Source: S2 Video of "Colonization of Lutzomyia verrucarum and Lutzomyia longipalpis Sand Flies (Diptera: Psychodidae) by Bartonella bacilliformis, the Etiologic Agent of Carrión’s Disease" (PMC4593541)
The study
The authors feed two laboratory-reared sand fly species human blood mixed with Bartonella bacilliformis, then dissect flies at set times over two weeks and look for the bacteria by fluorescence microscopy. L. verrucarum is a known carrier of this bacterium; L. longipalpis is not thought to be one in nature.

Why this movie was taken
It is part of the basic description of the early time point, in L. longipalpis; a companion movie shows L. verrucarum. The view is the abdominal midgut of a female dissected into saline 24 h after the infected blood meal. The bacteria (strain San Pedro) carry a plasmid for green fluorescent protein, so green reports bacteria; the paper does not identify the larger, fainter round or diffuse objects. Single panel, wide-field fluorescence, 1000x. No clock or scale bar is visible in the frames supplied, and the frame interval is not stated.

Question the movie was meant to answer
What are the bacteria like in the midgut of this species one day after feeding, in shape, distribution and behaviour?

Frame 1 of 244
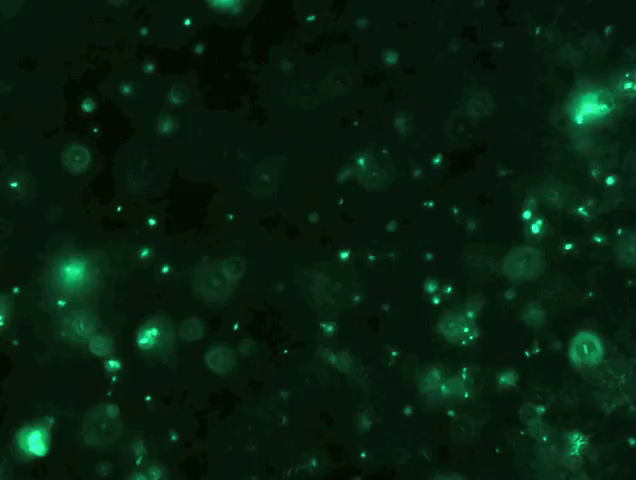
The abdominal midgut of a female sand fly stores and digests blood. In blood-fed sand flies generally, the gut epithelium secretes proteases and wraps the meal in a chitin-containing peritrophic matrix, so bacteria swallowed with blood must survive digestion and eventually escape that enclosure to persist. *Bartonella bacilliformis* is a small, Gram-negative rod with flagella at one pole, and mutants without flagellin cannot enter human red cells [PMC6434794]. Here its GFP reveals how it fares in *L. longipalpis*, not a known natural carrier, one day after feeding, when digestion is normally well under way.

At this point many bacteria are still present and retain GFP, though fluorescence alone does not prove they are alive. Many appear as compact dots or short rods, singly or in small groups, while others are probably packed into bright clumps, one with short spikes splaying from its edge that could be rods or strands. They are spread unevenly, with some gathered on or beside faint, hazy material. The dim round bodies could be blood cells, gut cells or digestion products, but some ringed discs may simply be defocused bacteria, so I would not call them infected cells. One still cannot separate swimming from drifting or attachment; the coming frames can test whether single and clumped bacteria move independently.

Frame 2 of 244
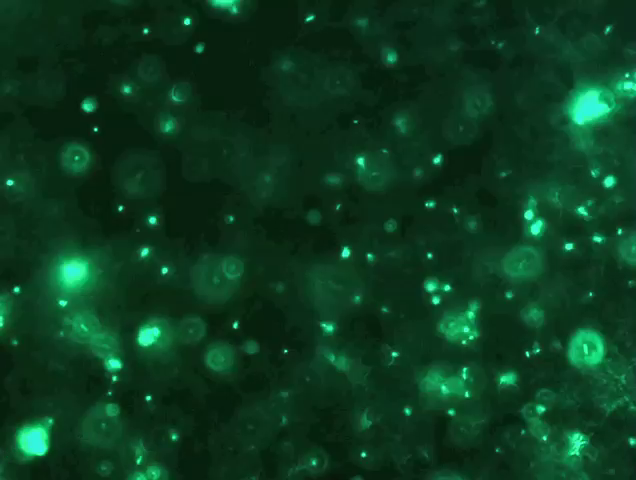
Most bacteria held their places over this short interval, while a few singles shifted independently. The large clumps, the bacteria dotted along the hazy bodies and the rod centred in the bright ringed disc keep their positions and orientation, as expected if they are stuck to one another or to gut contents. By contrast, one single near the left edge moved about its own length, and another, higher up, went from a compact spot to a faint ring, probably by changing depth. Because their neighbours stayed put, bulk flow is unlikely, but steps this small fit Brownian jiggling as well as flagellar swimming.

The whole field brightened together, background included, so this is a recording change rather than bacteria making more GFP. It does expose a fine, branching mesh beside the ringed disc, with bright specks on it. This could be bacteria tangled in digested blood or matrix, though the paper does not identify it.

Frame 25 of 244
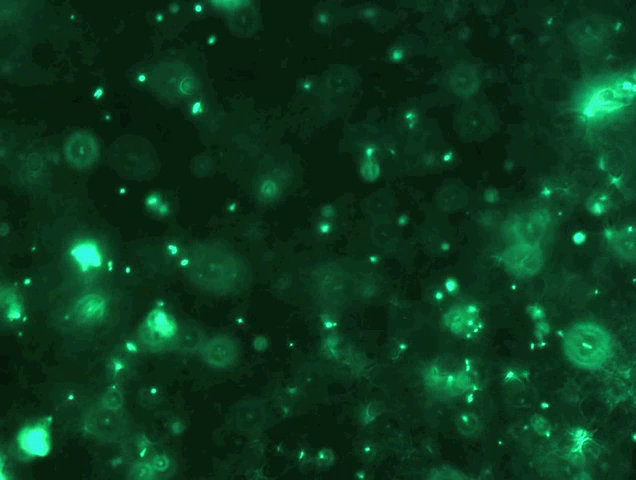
The bacteria in the gut contents now show two kinds of motion: slow shared carriage and, for a few, much longer independent travel. Over this interval most singles and clumps drift the same way by roughly one rod length, so I should correct my view that bulk flow was unlikely. The drift is weakest near the branching mesh and in the lowest clump, so those are probably anchored or caught in stiffer material. By contrast, one hazy, defocused body in mid-gut contents runs almost straight and largely against that drift, covering about fifteen rod lengths while sharp singles near its path barely move. Swimming is the likeliest cause, though a current at its own depth is still possible. Shorter departures, such as one bacterium closing on the next, need no propulsion.

The round bodies also become easier to interpret. The rod in the ringed disc swings one way, part-way back, and then on to nearly a quarter turn while its rings widen, which fits thermal tumbling. A sharp bacterial clump beyond the mesh-side groups fades into a large, hazy, ringed body. Both favour defocused bacteria over infected cells, at least here. Meanwhile fine hairlike strands have come into focus around several clumps; these could be thin rods or matrix fibres, but cytoplasmic GFP should not label flagella.

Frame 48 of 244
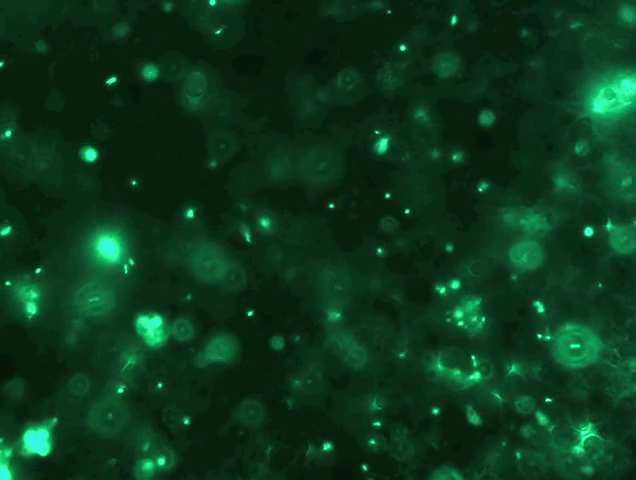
A few individual bacteria keep travelling far on their own, while the bacteria packed into clumps move slowly as units. One small body in the upper gut contents follows a nearly straight path for most of the interval, covering almost twenty rod lengths, and others make shorter runs on different headings, including nearly opposite ones. Singles around them move only about one rod length, so one shared current cannot account for these runs; swimming probably does, although small local currents remain possible.

The large compact clump on the left keeps drifting as before, but the lobed clump just below creeps the opposite way, as does the rod in the ringed disc. My earlier single drift direction was therefore too simple; layers at different depths are probably sliding past one another. Even so, neither clump breaks up, so most of their bacteria are held together by mutual adhesion or trapping material, although one dot emerges from the edge of the compact clump and draws away. The star-like cluster near the mesh hardly moves, which supports local anchoring. The pair beside the compact clump changes its tilt and spacing while staying nearly in place, as passive jostling would produce.

A ringed body at upper left shrinks to a bright spot, re-forms its ring and shrinks again, while a streaked body resolves into a central rod with fringes. Both strengthen the case for defocused bacteria; some shared blurring is probably refocusing.

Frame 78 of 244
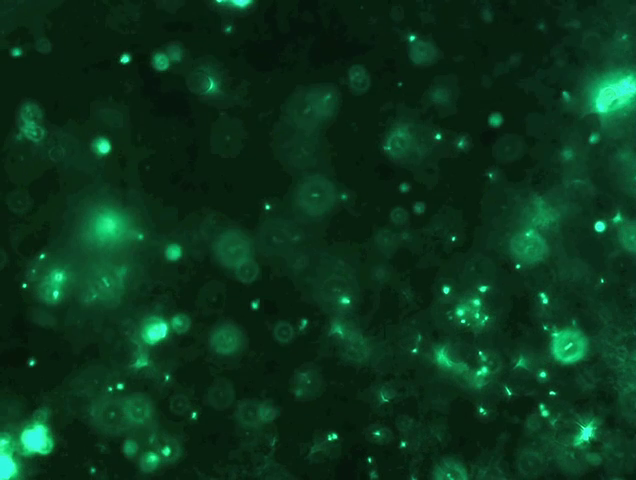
Some bacteria in this first area are swimming. A rod inside a defocused ring travels about fifteen rod lengths on a smooth curve, and from roughly a third of the way into the interval it can be seen turning its long axis with its path, first pointing down and then sideways, while sharp singles close by hold still. A particle carried by flow need not stay aligned like this, so self-propulsion is the better explanation. Just above the compact clump, a thin bacterium also darts away in a straight line for four successive frames, about two rod lengths per frame and drawn out along its path, as another leaves beside it on a different line. Its long outline is probably motion smear.

Other motion is passive. The compact clump on the left blurs steadily into a broad haze as it drifts; that is better explained by leaving focus than by lysis or GFP loss. A group entering at the left edge changes from dots to overlapping rings, further evidence that rings are defocused bacteria. The rod below the compact clump turns one way, hesitates, then swings back past its starting angle, which fits thermal tumbling better than steady flagellar rotation.

Near the mesh, the star-like cluster stays put and sharpens into radiating spikes, while a neighbouring group resolves into separate bacteria without dispersing. Adhesion or trapping matrix probably holds both.

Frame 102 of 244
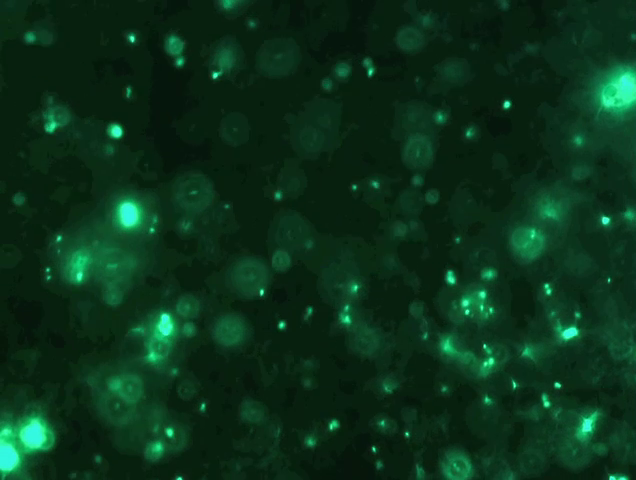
Individual bacteria continue past the anchored or clumped ones on long, steady paths. The ringed rod that turned with its curved path now heads sideways through mid-gut contents, travelling well over ten rod lengths at about half a length per frame with its axis roughly along its path, while the compact clump creeps the opposite way. Its smooth progress over both intervals strengthens the case for swimming over a separate flow layer. The single beside the compact clump is less clear: it moves steadily toward the lobed clump, overlaps it, and a blurred body then appears beyond it on the same line. It probably passed at another depth, so meeting a clump in projection need not mean adhesion.

The compact clump sharpens again into a dense mass, confirming that its earlier haze was defocus rather than lysis. Near the mesh, the ringed disc collapses into a bright, short body, so that "cell" was also defocused bacteria. The star-like cluster blurs slightly, and the dotted group changes little; both remain in place, consistent with local trapping.

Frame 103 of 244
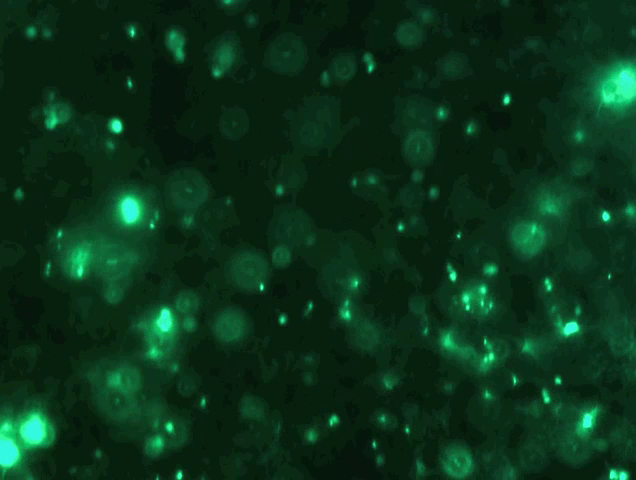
Little changed biologically over this single step. The free bacteria, the clumps and even the bacteria anchored by the mesh shift together by a small, similar amount, so the whole preparation or stage moved and the bacteria were not swimming in concert. The dotted group, the star-like cluster and the lobed clump keep their arrangement through the jolt, as expected of cohesive units, although one shared shift is a weak test of how firmly they are held.

Two defocused bodies add independent motion: the rod in the ringed disc beside the compact clump steps leftward, while another near the top steps rightward. Sliding layers or swimming could explain this. A few hazy or ringed bodies sharpen to dots while another opens into a ring, so bacteria at different depths are crossing focus. Several dots also stretch along the shared shift, including a pair left of the lobed clump; this is probably motion blur, so a one-frame streak is poor evidence for a fast swimmer.

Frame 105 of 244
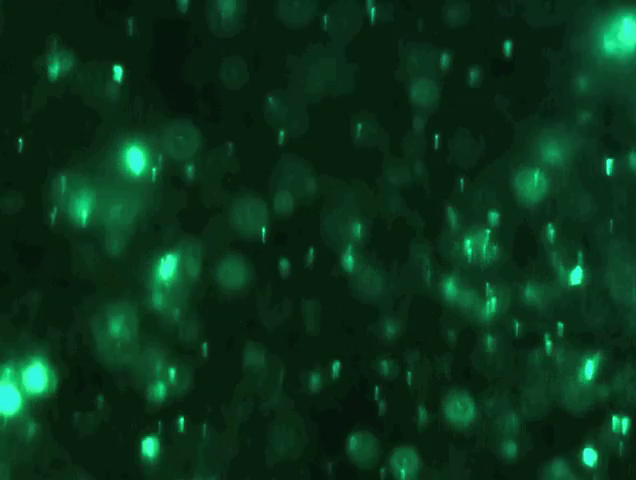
The bacteria keep their arrangement while the operator, most likely, moves the stage to a neighbouring part of the gut contents. Free singles, clumps, mesh-bound groups and defocused bodies all travel nearly the same distance in the same direction. Flow within the gut contents should carry different depths at different speeds, so this supports the earlier reading of a preparation or stage shift. The bacteria therefore look like long parallel rods only because of motion blur; they have not elongated or aligned.

The star-like cluster, dotted group and lobed clump stay intact, but a stage move puts little strain on them, so this says little about adhesion. Against the shared shift, the rod in the ringed disc beside the compact clump continues leftward, extending its independent motion, though it could be swimming or carried by a local current.

The newly exposed strip holds compact bright bodies, singles and ringed bodies, so the same mixture of dispersed and probably clumped bacteria extends beyond the original field.

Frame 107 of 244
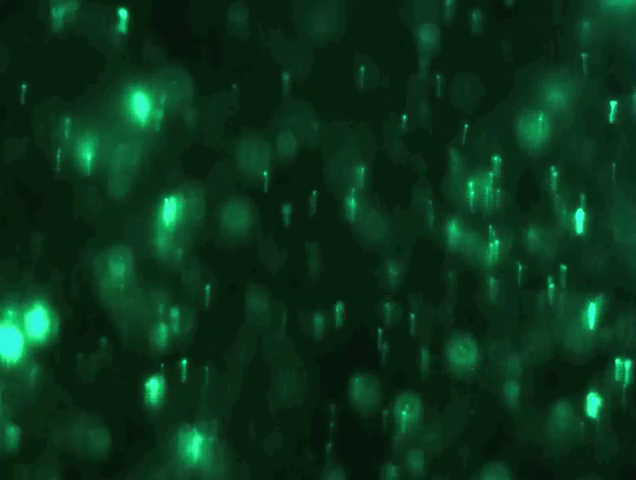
The bacteria keep their spatial arrangement as the viewing area moves further through the gut contents. Singles, mesh-bound groups and most large clumps undergo almost the same displacement, with streaks lengthening and then shortening, so this remains a stage movement rather than collective swimming. Many bacteria now look like a bright head with a trailing tail; the tails run parallel along the shared movement, so they are probably blur from uneven motion, not flagella, which cytoplasmic GFP should not label.

Against that shift, a sharp dot in mid-gut contents has no clear counterpart earlier, and a small spot to its left initially lags well behind its neighbours, then is lost. Swimming, a local current or a change of depth could explain either.

The newly exposed strip contains a large, bright, ragged-edged clump, probably another bacterial aggregate, along with singles and hazy bodies. Clumping is therefore not peculiar to the first field, though the cause of cohesion remains unresolved.

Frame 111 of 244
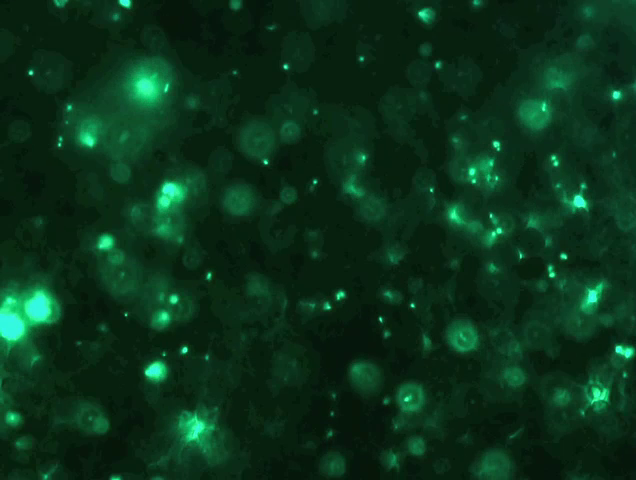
The bacteria lose their streaks as the stage movement slows, and most prove to be dots or short rods, singly or in pairs, which confirms that the tails were motion blur. A small shared shift remains, but neighbours keep their spacing, so most singles show no swimming here.

One bright body above the big clumps at the left edge behaves differently. It outpaces that shared motion and veers sideways from it, by more than a rod length relative to its neighbours, while it sharpens from a haze into a compact spot and leaves a faint ringed body behind. A bacterium or small aggregate is probably being carried, or swimming, toward focus; steady progress favours directed motion over Brownian jiggling but cannot separate those two.

The compact clump at lower right opens into a star with radiating spikes, much like the one at lower left. This is too fast for growth, so focus is revealing rods or strands already there. Above it, bright arcs border a dark, rounded gap, perhaps bacteria lining an unlabelled object in the digested meal.

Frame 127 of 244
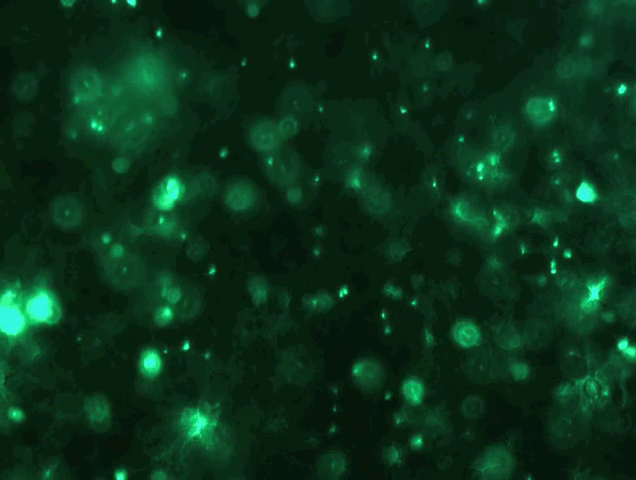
With the stage nearly still, most bacteria hold their places while a few bodies travel between them, so the gut contents combine trapped or cohesive groups with freely moving material. The bright body above the big clumps keeps advancing obliquely past its neighbours, sharpens to a compact spot, then opens into a ringed disc. It has crossed the focal plane and left it, which is more evidence that rings are defocused bacteria. A hazy body in mid-field later takes a similar course; two bodies sharing a direction favour a local current, though swimming remains possible.

At upper left, the bright haze dims as a ringed rod separates sideways from it, and the clump beside it resolves into distinct bacteria. This could be a bacterium leaving a loose aggregate or two layers sliding apart. The lobed clump changes its outline but does not disperse, consistent with a cohesive group turning. At lower right, the star loses its bright centre and shows curled strands; changing depth probably exposes rods or matrix, but their identity is unresolved.

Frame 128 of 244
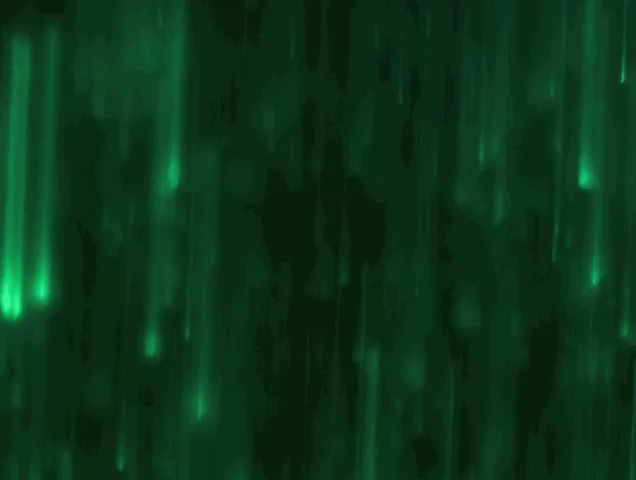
The bacteria show no biological change that can be read here; the operator has almost certainly moved the stage quickly to another part of the gut contents. Clumps, the star-like cluster and the few singles still traceable draw out into straight, parallel streaks, and those whose full length is visible are similarly long. Each bright end lies close to where that clump or bacterium had been resting, so the camera probably caught a brief pause followed by fast motion. Swimming or sheared gut fluid would give varied lengths and directions.

Most singles vanish because their little GFP is spread along the path, not because they lysed or left. The big clumps stay traceable, as expected of masses holding far more GFP. The paired clumps at the left edge keep their spacing, but a stage move hardly tests their cohesion. One streak in lower mid-field starts beyond the edge of the earlier view, so another bright body, perhaps an aggregate, is coming in.

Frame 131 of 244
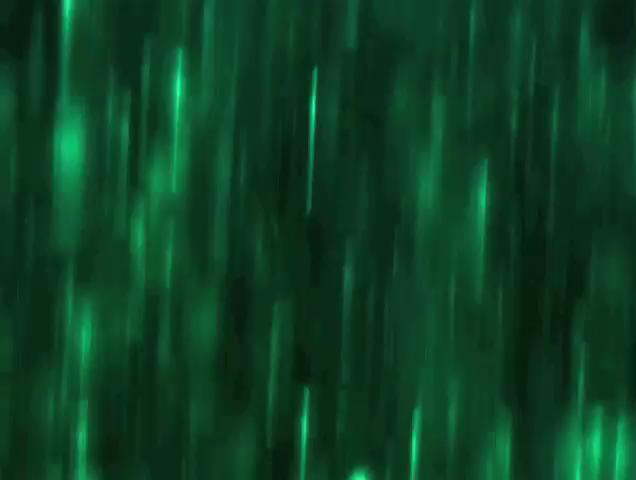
The bacteria show no activity of their own that can be read here. The stage is still carrying the view through the gut contents, and the earlier large clumps have left it, so this is now a different population. Sharp singles and broad hazy bodies, which probably lie at different depths, travel together along nearly the same path, as expected if the contents move as one block. Streaks shorten toward the end of the interval, so the move is slowing.

The whole view also brightens by about a fifth. Shorter streaks only gather each bacterium's light into less space, so they cannot explain that rise. The contents coming in probably hold more bacteria or other fluorescent material, or bacteria whose GFP the lamp has not yet faded; a change in camera gain is also possible.

Streak width is more informative than length: the thin ones are probably single bacteria near focus, while the broad ones are clumps or defocused bacteria. A tight group of bright bodies enters at lower right, possibly another aggregate. Bacteria therefore extend well beyond the first area, but their shape and any swimming must wait until the stage stops.

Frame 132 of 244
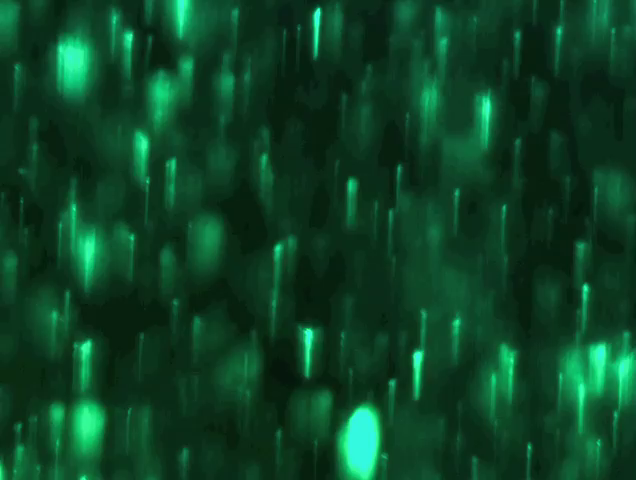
The bacteria in this new area are becoming readable as the stage slows: their streaks shrink to roughly half of their former length, and many faint singles emerge as their GFP is spread over less distance. They are still moving almost as a block, sharp singles and hazy bodies alike, so no swimming can be read yet. Many streaks now end in a compact or crosswise head, probably the bacterium's actual outline as the motion eases. The crosswise heads fit short rods, or pairs, lying across the path, so I should add orientation to my earlier explanation of streak width.

Singles appear scattered through much of this area, and the lower-right group separates into several bright bodies, as expected of a loose cluster. The bright body entering at the bottom edge becomes a smooth, saturated oval. It could be a dense bacterial aggregate, but saturation and blur hide any individual rods, and an autofluorescent piece of the meal is also possible.

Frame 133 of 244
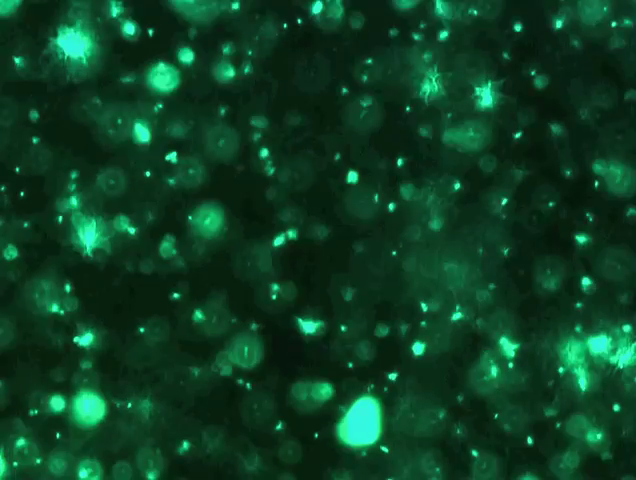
The bacteria of this second area prove to be organised much like those in the first: the stage has all but stopped, and the streaks collapse into dispersed dots and short rods, pairs, small groups and spiky clumps. Each resolved body sits near the head of its former streak, confirming that the heads recorded real outlines. However, at least two broad heads were small, irregular groups rather than single rods lying crosswise, as I had suggested.

At least four clumps here have radiating spikes, so the star form recurs in the gut contents. Rods sticking together around a core could produce it; in some other *Bartonella*, surface adhesins promote such autoaggregation, but matrix fibres remain possible. The bright oval instead keeps a smooth, fairly sharp edge without spikes, which makes it less like these clumps, though saturation may hide rods.

Many faint discs contain a central dot or rod, again fitting defocused bacteria. Swimming cannot be judged from this single sharp view.

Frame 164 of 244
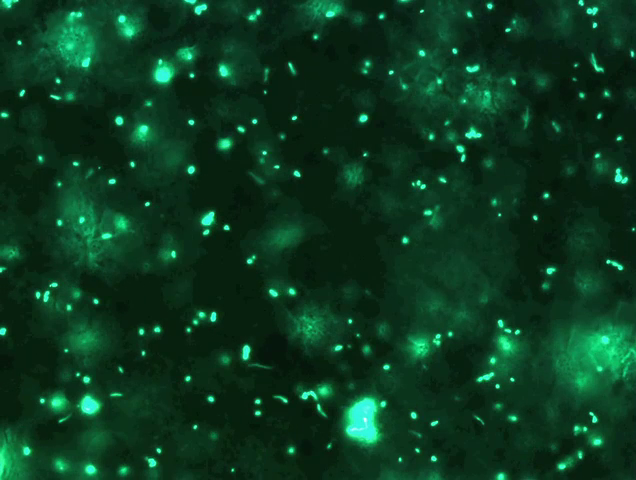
The bacteria in this second area come into sharp view because focus shifts, first briefly away and back, then decisively to another depth, and at that depth a minority are plainly swimming. Thin, curved bodies can be followed from frame to frame along their own axes, on many different headings, at up to about two rod lengths per frame, while most dots hold still. One wriggles past a stationary pair of dots. Slower movers look like short rods and faster ones like long threads, so the thread shape is mostly smear during the exposure, not elongated bacteria.

Most ringed discs give way together to dots and short rods, the strongest support yet that rings were defocused bacteria rather than infected cells. The smooth oval becomes a ragged mass with rod-like texture, so it is probably an aggregate, and its smooth edge was partly defocus.

Meanwhile several star clumps dissolve into mottled haze. This is too coordinated for dispersal. At the intermediate focus before the final shift, one star resolved into curved strands that fork and reach toward a neighbouring body, which short rods would not do. I should therefore withdraw the star form as evidence of rods sticking around a core; a fibrous matrix from the meal or gut is likelier, although its fluorescence is unexplained.

Most dots hold position, perhaps trapped in gut material or stuck to tissue or glass at this depth.

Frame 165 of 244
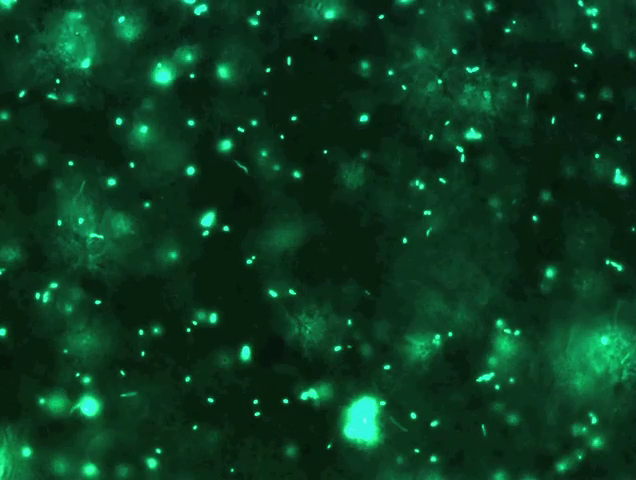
A minority of the bacteria keep swimming under their own power through this single step. Several thin bodies advance along their own axes while nearby dots hold still. One in the upper middle begins about where its previous trace ended, and streaks at lower left and upper right make similar steps that continue paths already under way. Their headings differ, so one shared current cannot explain them all.

Just left of the paired clump below mid-field, a curved body gives way to a compact dot near one end of its former outline. It had been wriggling along its own path past two resting dots in the preceding frames, so this is very probably the same bacterium stopping: a short rod that looked long only while it moved. In *B. bacilliformis*, flagella at one pole are known to drive such movement [PMC6434794].

Other streaks vanish, and the large aggregate loses its rod-like texture as focus shifts slightly, so disappearance alone does not show swimming. Most dots stay put, probably trapped, adherent or inactive.

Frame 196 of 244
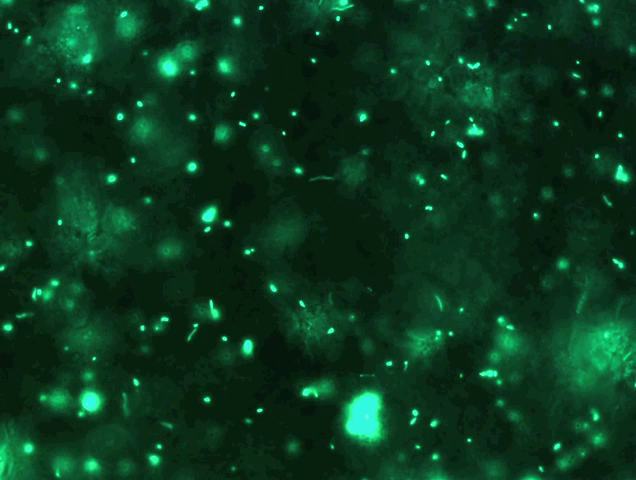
A minority of the bacteria keep swimming, and individuals switch between moving and resting. Fast ones can be followed through the whole of long, gently curved runs; one covers more than twenty rod lengths in nine frames, drawn out along its path at nearly three lengths per frame, while dots nearby stay put. Headings cover every direction, and focus is nearly steady, so neither a shared current nor defocus explains them. One bacterium shows the whole cycle: it leaves the edge of a mid-field haze, runs, pauses for two frames beside a resting dot as a compact spot, then runs off on another heading.

Slower movement also occurs. The bacterial dot within the branched hazy clump at left holds still, then creeps out across the haze and past its edge in small, steady steps over about ten frames, and comes to rest outside. Higher up, a dot over another haze gains a short tail and goes, and a new stationary dot appears nearby. At least some clump-associated bacteria are therefore only loosely held, or merely lie over the clump.

The right member of a pair in mid-field also edges away late, so a still bacterium is not necessarily dead or firmly attached. Still, the resting dots jiggle only about a third as much as those in the first area, so most are probably fixed to gut material, tissue or glass.

